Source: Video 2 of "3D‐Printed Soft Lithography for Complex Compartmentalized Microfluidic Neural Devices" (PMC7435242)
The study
The authors 3D-print silicone (PDMS) directly onto patterned moulds to make open-well culture devices with separate compartments joined by microchannels, and test whether human neural stem cells can be differentiated and kept in them.

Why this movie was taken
It is part of the functional testing of cells differentiated from M-hNSCs, a human neural stem cell line from the ventral midbrain. Calcium is followed by confocal fluorescence (spinning disc, 20x objective, 37 °C). The indicator is most likely GCaMP3 driven by the neuronal MAP2 promoter and delivered by lentivirus, brighter when calcium rises; the video caption does not name it. A high-potassium buffer (450 mM KCl; 50 µl into 100 µl) is added to depolarise the membrane; the moment of addition is not stated. Single panel, false colour, apparently from dark purple (low) to yellow (high). 40 frames; the printed clock runs from 0.00 to 2.73 s, about 0.07 s per frame. Scale bar 50 µm.

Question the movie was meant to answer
Does the calcium signal in these cells change around the addition of the stimulation buffer, and if so where and when?

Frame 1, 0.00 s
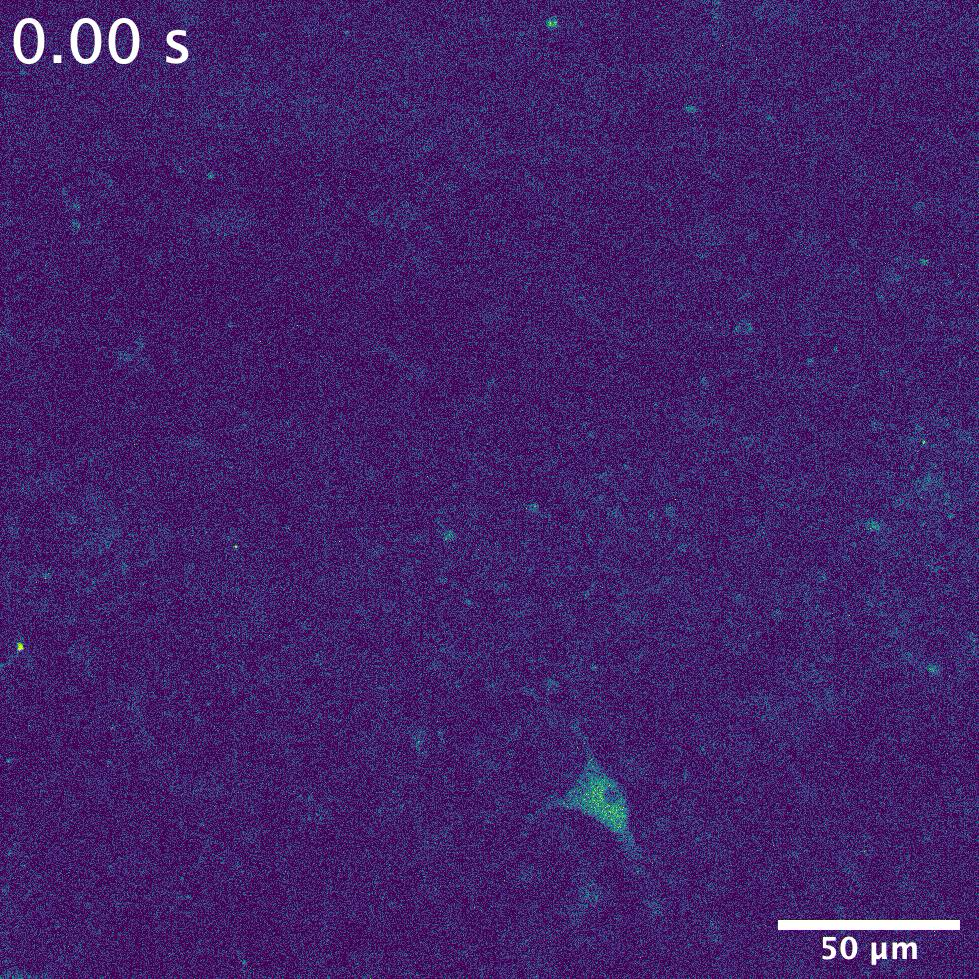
The system is a culture of human midbrain neural stem cells differentiated toward neurons, and the test is whether they have acquired excitability. A resting neuron pumps and buffers its cytosolic calcium down to roughly 100 nM, and its potassium gradient holds the membrane negative. Fully mixed, the added buffer would bring external potassium to about 150 mM, near the intracellular level, so the potassium equilibrium potential would collapse toward 0 mV. Cells with voltage-gated calcium channels should then admit calcium, which the indicator, probably GCaMP3, would report as brightening within about a tenth of a second.

One cell stands out now, with a soma nearly 20 µm across that tapers into at least three processes, a neuron-like multipolar shape. Its cytoplasm is moderately bright around a darker round area, probably the nucleus, from which GCaMP3 is usually largely excluded. I read this as resting calcium in a strongly expressing cell, but one frame cannot separate expression level from calcium, or show whether the buffer has arrived. Elsewhere there are only faint patches and small puncta: perhaps weakly expressing or out-of-focus cells, bits of neurite or debris. Darkness there does not mean absence of cells, since unlabelled or quiet ones would be invisible.

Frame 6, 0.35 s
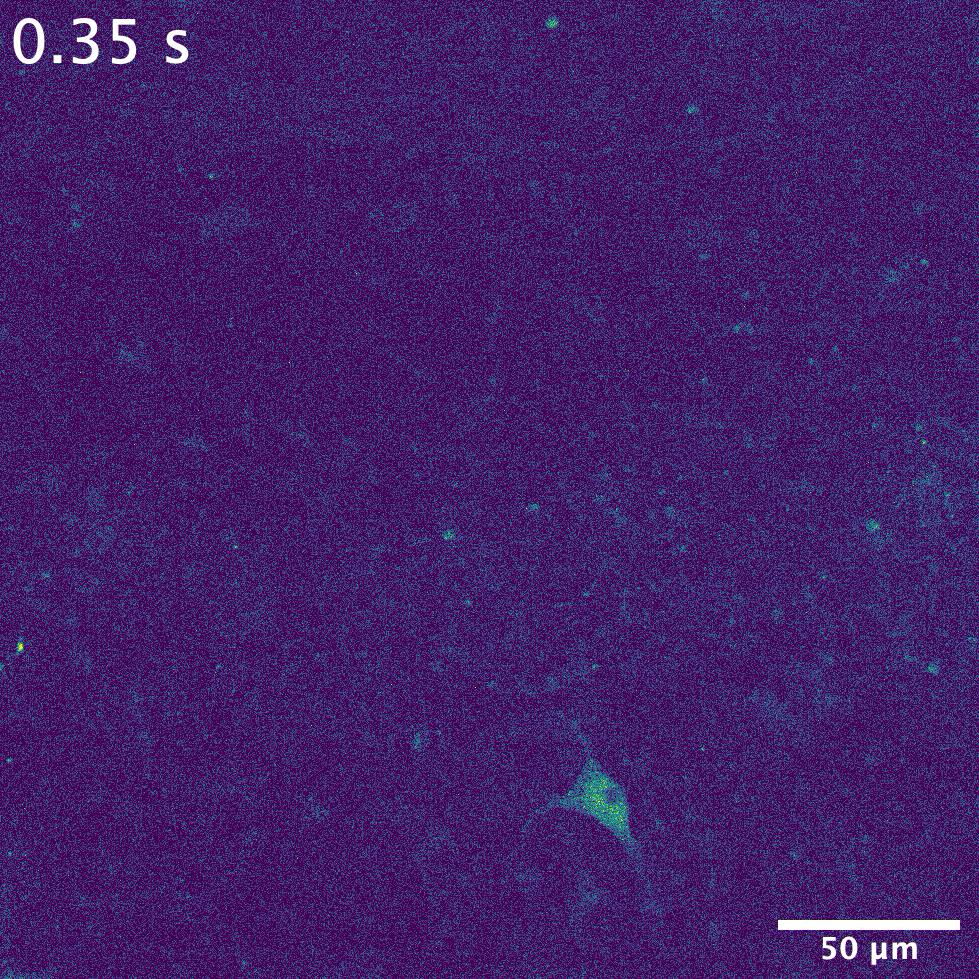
The multipolar cell holds its calcium steady over this third of a second: its soma and the roots of its processes keep the same brightness in every frame, within the pixel noise, and the darker presumed nucleus stays distinct. Influx through pumps and leak channels is presumably balanced by extrusion, as in an unstimulated cell.

A sustained potassium depolarisation reaching a cell with calcium channels should have begun to show by now, since GCaMP3 typically rises within a few hundred milliseconds. The simplest reading is that the buffer has not yet reached this cell, though a cell lacking enough channels, or one already at a plateau, would look the same. Small events could also be missed, because GCaMP3 reports single action potentials poorly in other neurons. The faint patches and puncta elsewhere do not brighten either, so this stretch serves as a provisional baseline.

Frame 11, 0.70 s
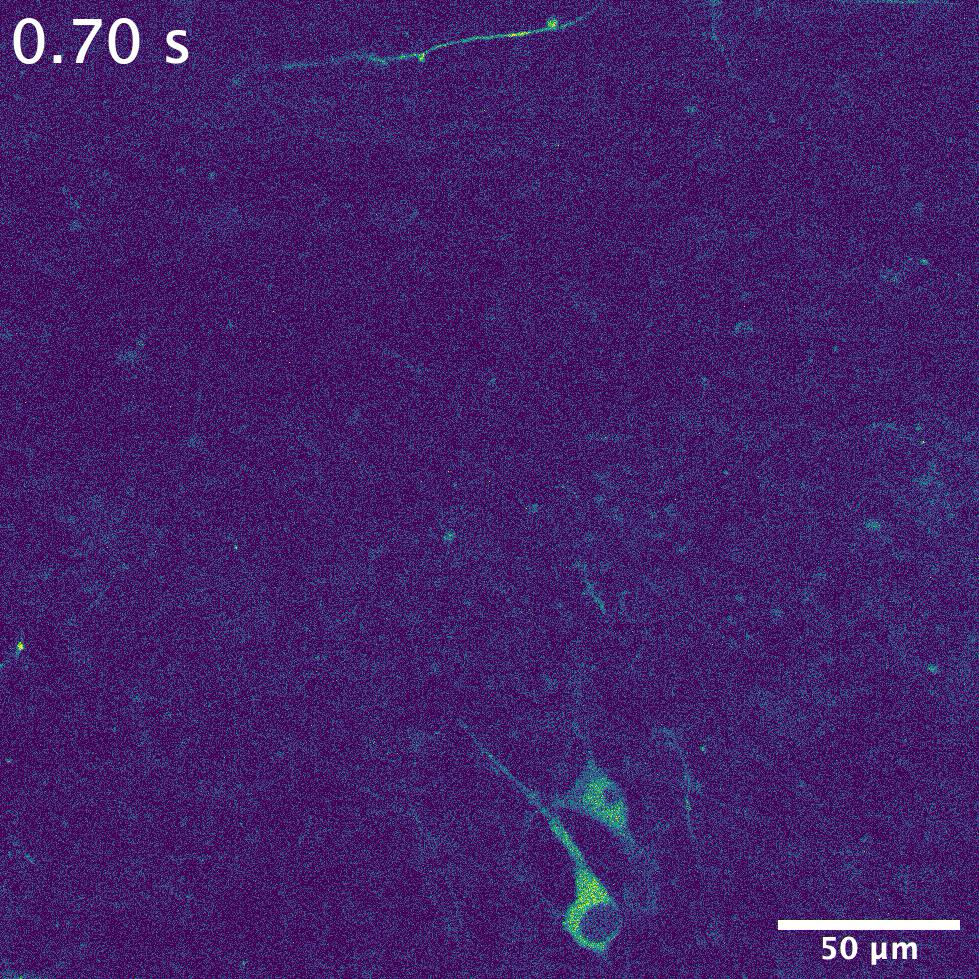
Calcium appears to rise abruptly in a previously quiet neuron and several neurites, the first response in this movie. Between 0.56 and 0.63 s a second cell, just beyond the multipolar one, lights up in its soma and a process roughly 55 µm long, then climbs a little further by 0.70 s, with the presumed nucleus staying dim. A thin neurite about 240 µm away appears at the same moment and strengthens, and a fine curved one beside the multipolar cell becomes visible.

Soma and process rising together suggest depolarisation opening voltage-gated calcium channels, rather than a slow calcium wave. GCaMP3 can report this within one or two frames, as its fastest binding half-time is about 35 ms at 20 °C (PMC4630588). The likely cause is the potassium buffer, carried by flow, since diffusion over that distance would take many seconds; spontaneous or synaptic firing remains possible. However, a few small puncta that had been steady begin to dim or vanish now, which a calcium rise would not explain, so liquid addition may also be shifting the focal plane.

The multipolar cell does not brighten, perhaps having few calcium channels or already raised calcium. One earlier faint patch matches the neck and flank of the responding cell, which was therefore already faintly visible, dim or partly out of focus, before the change.

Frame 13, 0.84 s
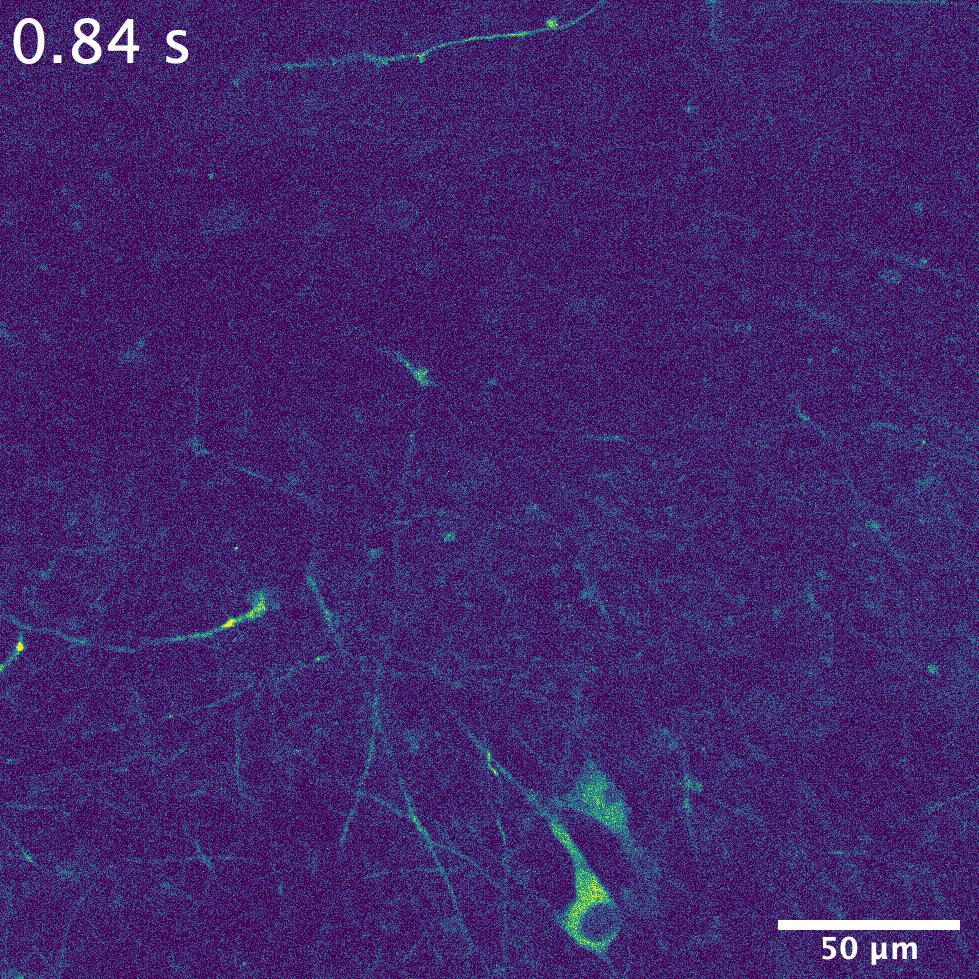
Many fine neurites become visible across the culture, fitting a high-potassium depolarisation that now recruits a network rather than one cell. By 0.77 s, crossing neurites appear beside the multipolar cell, and a short process with a bright swelling appears farther off. By 0.84 s this process is visible for about 70 µm and has a brighter end, perhaps a small soma or growth cone. Another compact cell body or swelling and several thin neurites emerge beyond. Thin neurites should respond quickly because their large surface-to-volume ratio lets modest calcium influx raise concentration steeply. The staggered onset, moving away from the two large somata, could reflect spreading buffer, though the far neurite was already bright.

The second cell's soma reaches its plateau by 0.77 s. The multipolar soma still shows no rise, but its presumed nucleus becomes harder to make out, and the small static puncta lose about a quarter of their signal. The compact body also tightens from a diffuse smear as it brightens. Liquid addition may therefore have moved the focal plane onto a mat of neurites, so calcium entry and refocusing could both contribute.

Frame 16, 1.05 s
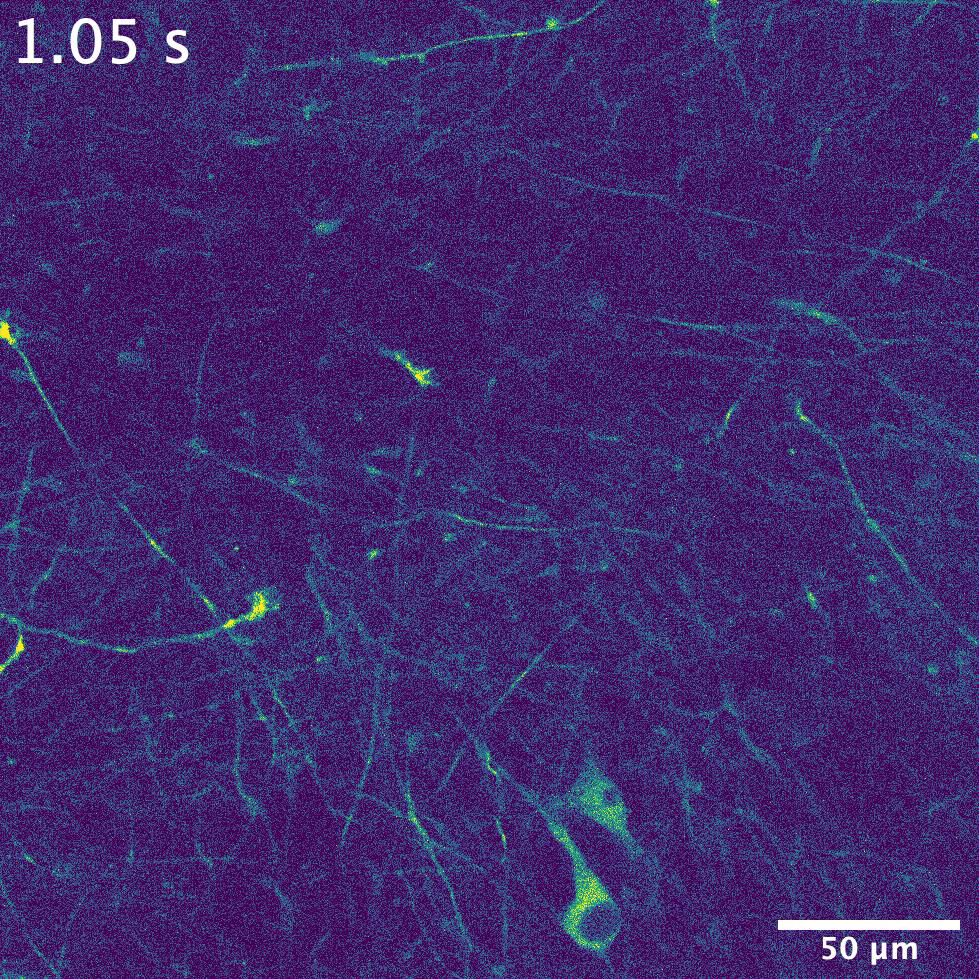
Signal now spreads through most of the visible neurite network. Between 0.84 and 0.91 s the compact body in the middle of the culture and the swelling on the long process brighten sharply. The compact body keeps its place and outline in that step, which fits a real calcium rise, whereas the swelling also gains lobes that were not seen before, as refocusing would produce. A new bright body joins at 0.91 s and nearly doubles by 0.98 s, when an interrupted neurite of about 100 µm runs from it past the swollen process, with brighter spots that may be varicosities. Recruitment is still gathering pace at 1.05 s, as fine neurites begin to fill in across the side far from the multipolar cell.

This order, from the side of the two large somata through mid-culture, fits potassium arriving unevenly and depolarising each process directly, though synaptic spread could add to it. A tilting focal plane could sweep the field in the same order, and focus clearly contributes: the static puncta stay dimmed, with roughly one in ten lost, while the multipolar cell's presumed nucleus becomes distinct again. The second soma stays on its plateau. The multipolar soma only begins to edge upward, by about 5% over rest.

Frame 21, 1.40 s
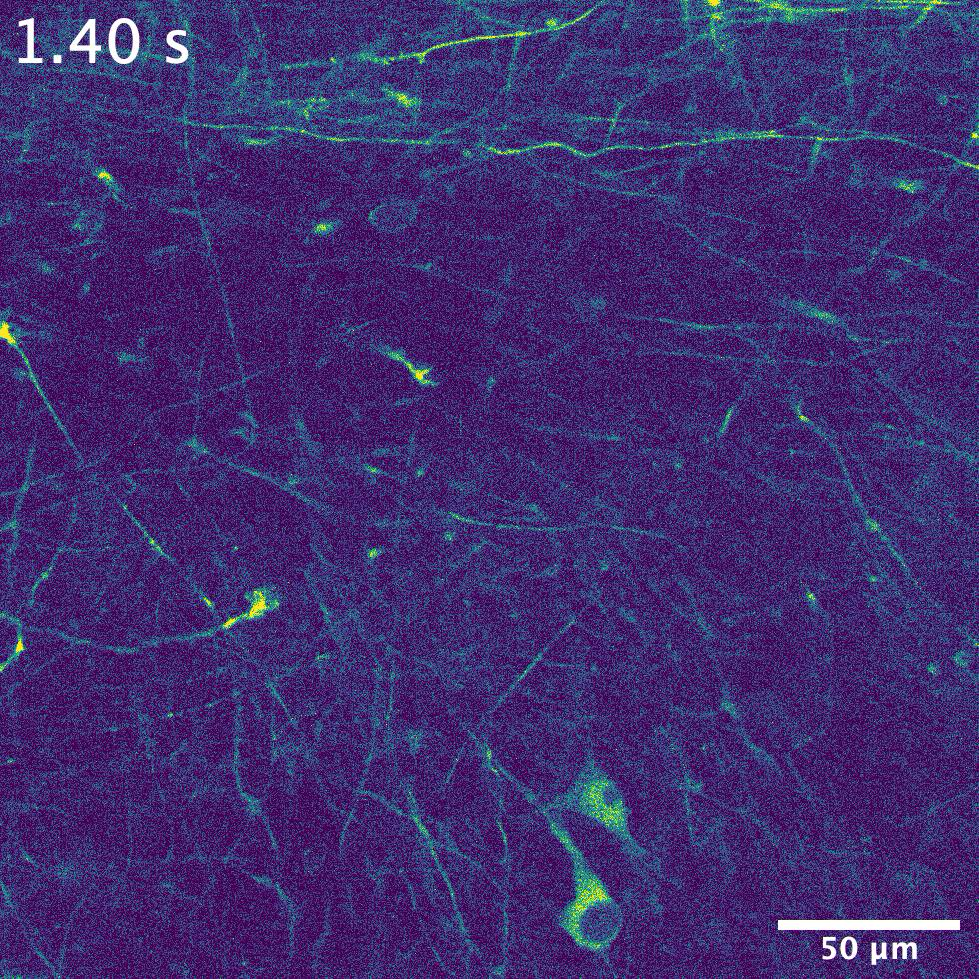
Neurites on the side of the culture farthest from the multipolar cell now come into view, completing a sweep across the field. The side of the large somata reached half-brightness at about 0.6-0.85 s and mid-culture at 0.9-1.0 s; most of the far side follows at about 1.3 s, an overall pace of roughly 0.3-0.4 mm/s. That is far too slow for action potentials and too fast for diffusing potassium, so buffer carried by flow or a tilting focal plane fits better. A neurite over 200 µm long lies across this direction and brightens nearly together along its whole length, with half-rise times within 0.1 s, so no signal is seen travelling from one of its ends to the other. Nearby, a diffuse patch tightens into a compact spot and an oval outline, already just detectable at rest, grows clearer, perhaps cytoplasm around a nucleus. Meanwhile the long process leading to the swollen body dims and several neurites near the large somata weaken.

This exchange suggests a shifting focal plane, though calcium extrusion could explain some dimming. The multipolar soma, unresponsive at first, is now climbing steadily and stands about 20% above rest, strongest around its presumed nucleus. That is a slow rise, as expected if influx fills a large volume gradually, though a better-centred optical section could add to it. The second soma stays on its plateau.

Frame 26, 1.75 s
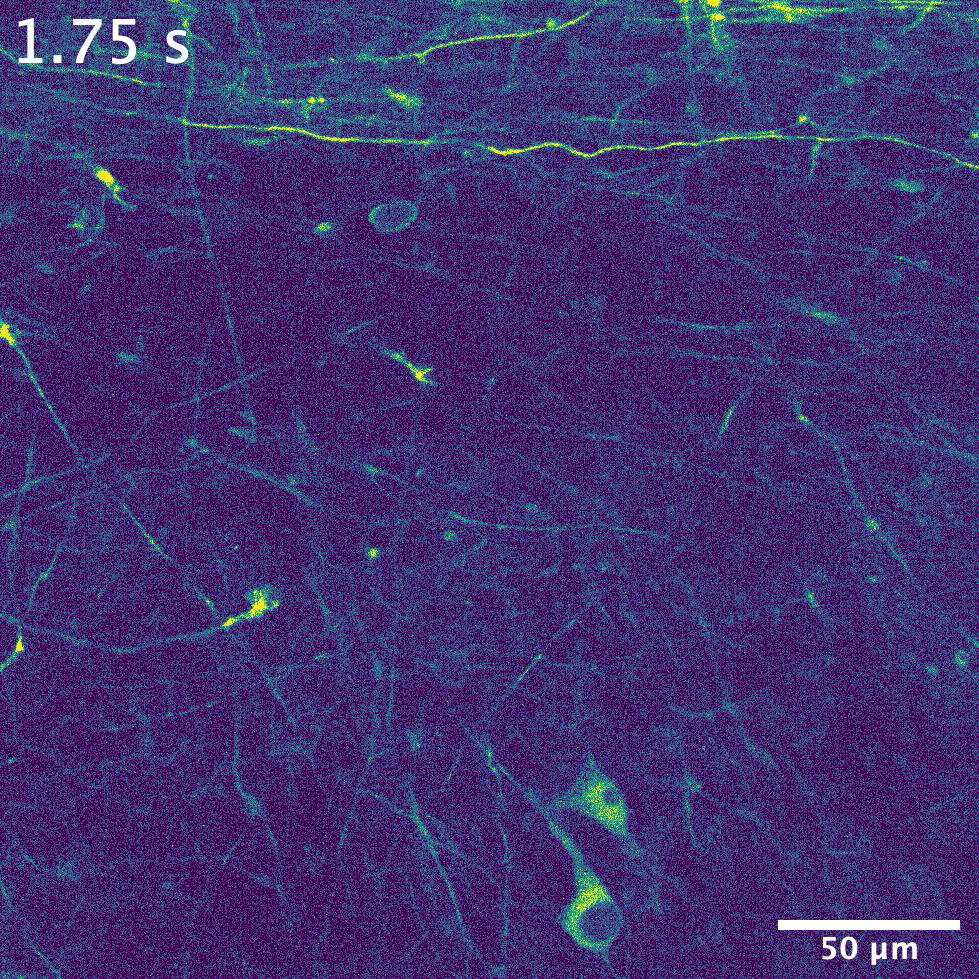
The responding neurites have mostly passed from recruitment into a held state. The swollen body on the long process and its neighbour in mid-culture, bright since about 0.9 s, largely keep their signal here. In other neurons, strong potassium depolarisation silences firing yet keeps calcium raised through L-, N- and P/Q-type channels and NMDA receptors (PMC7711227), so influx can hold calcium against extrusion. GCaMP3's decay, about 0.2 s to half (PMC3465963), would prolong the signal only briefly.

Change continues mainly on the side far from the multipolar cell. One compact body brightens steeply from 1.40 to 1.54 s and levels off by about 1.7 s, and the 200 µm neurite strengthens along its whole length until it is almost continuous. A rise to a plateau fits calcium entry. But the body's short tail also sharpens, the oval rim nearby becomes crisper, and a spot about 20 µm from that rim starts to dim. Such opposite changes in close neighbours point to continuing focal drift, so neither brightening is secure evidence of calcium entry. Fine neurites near the two large somata fade further. The second soma stays bright, while the multipolar soma keeps gaining slowly, to nearly 30% above rest, so it too may be admitting calcium.

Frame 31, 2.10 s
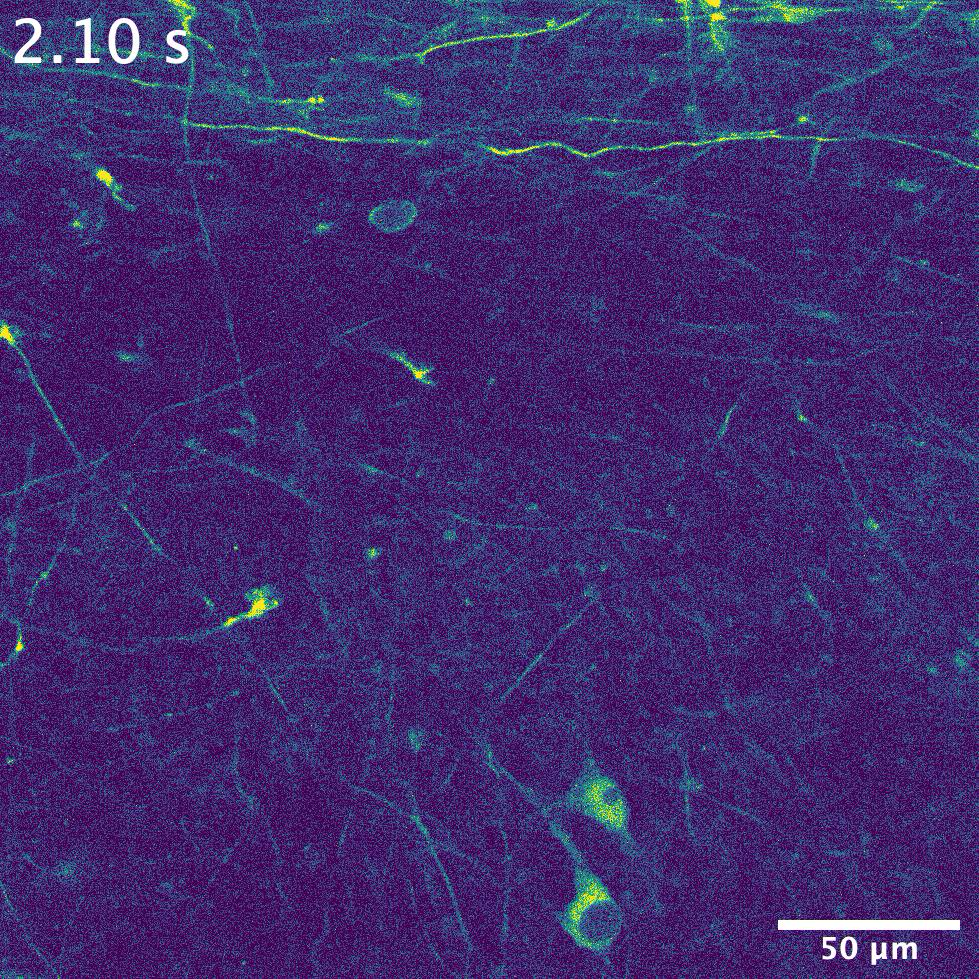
The network stays mostly in its held state, with no new wave of calcium entry. The swollen body and its neighbour in mid-culture remain bright, while the compact body and the 200 µm neurite on the far side pass their peak and begin a slow decline of roughly a tenth. The brightest parts are near the top of the intensity scale, so a larger fall could be hidden.

Many fine neurites fade gradually, including those around the two large somata and part of the long process leading to the swollen body. Pumps and sodium-calcium exchange could lower calcium fastest in such thin processes. A straight neurite near the large somata, in contrast, remains traceable for nearly 40 µm, much as it was at 1.40 s. Such uneven fading among neighbours fits slow focal drift as well as extrusion. The static puncta near the large somata, dimmed around 1 s, have largely regained their brightness, which suggests the focal plane is moving back toward where it began.

The multipolar soma is now about a third brighter than at rest, most strongly around its presumed nucleus, and it keeps this gain as the puncta recover. That makes a real, slow calcium rise in this cell more likely than refocusing alone. The second soma also stays bright, although its process dims.

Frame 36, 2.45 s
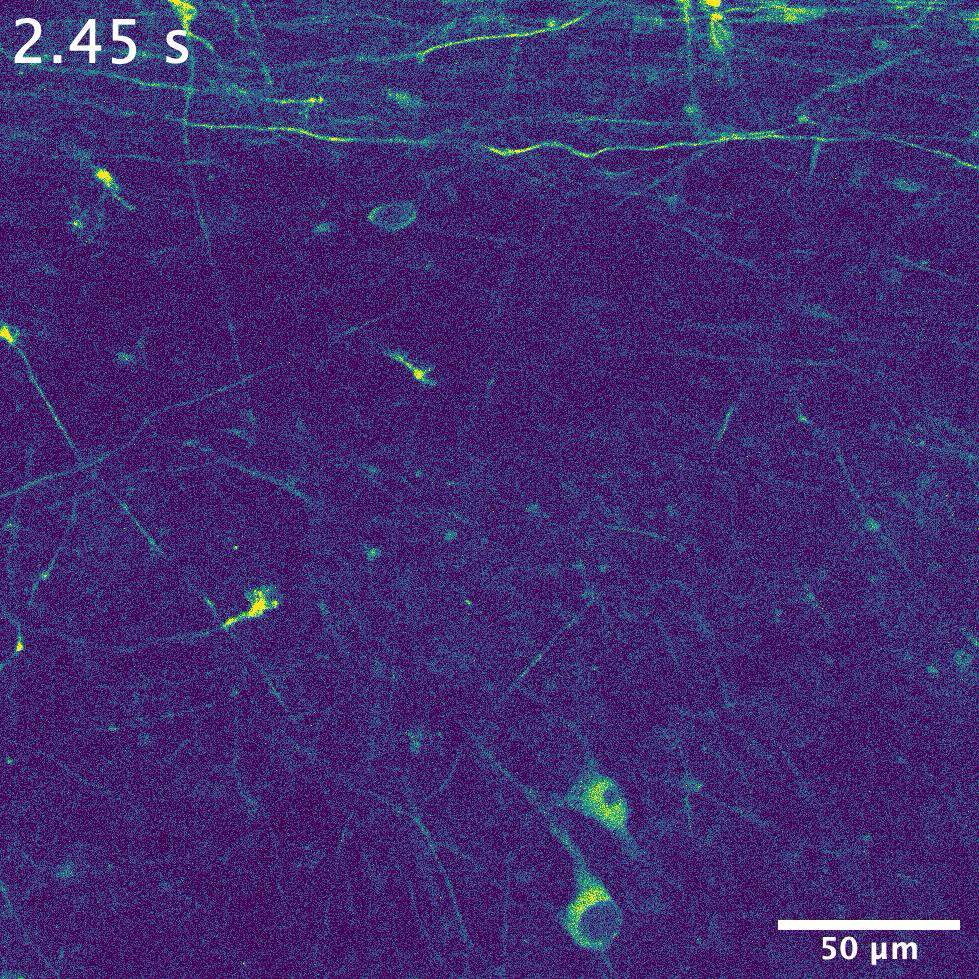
The responding network is still largely in its held state, with no new cell recruited and no general return to baseline. The swollen body has kept its signal, and its mid-culture neighbour most of it, for about 1.5 s. That would be long for a brief burst of action potentials, since GCaMP3 falls to half in about 0.2 s in cortical neurons (PMC3465963). It fits maintained depolarisation with continuing calcium influx, though intensity near the top of the scale could still hide a partial fall.

Decline is nonetheless spreading beyond the faintest neurites. On the far side, the compact body, the 200 µm neurite and the oval outline all lose signal gradually, and fine neurites between the large somata and mid-culture fade piecemeal. The straight neurite near the somata also weakens. Bleaching alone is an unlikely cause, because the swollen body and the multipolar soma do not fall with them. Calcium extrusion from structures with a large surface for their volume would fit, as would slow focal drift.

The multipolar soma holds its gain of about a third over rest, and the second soma stays bright around its nucleus.

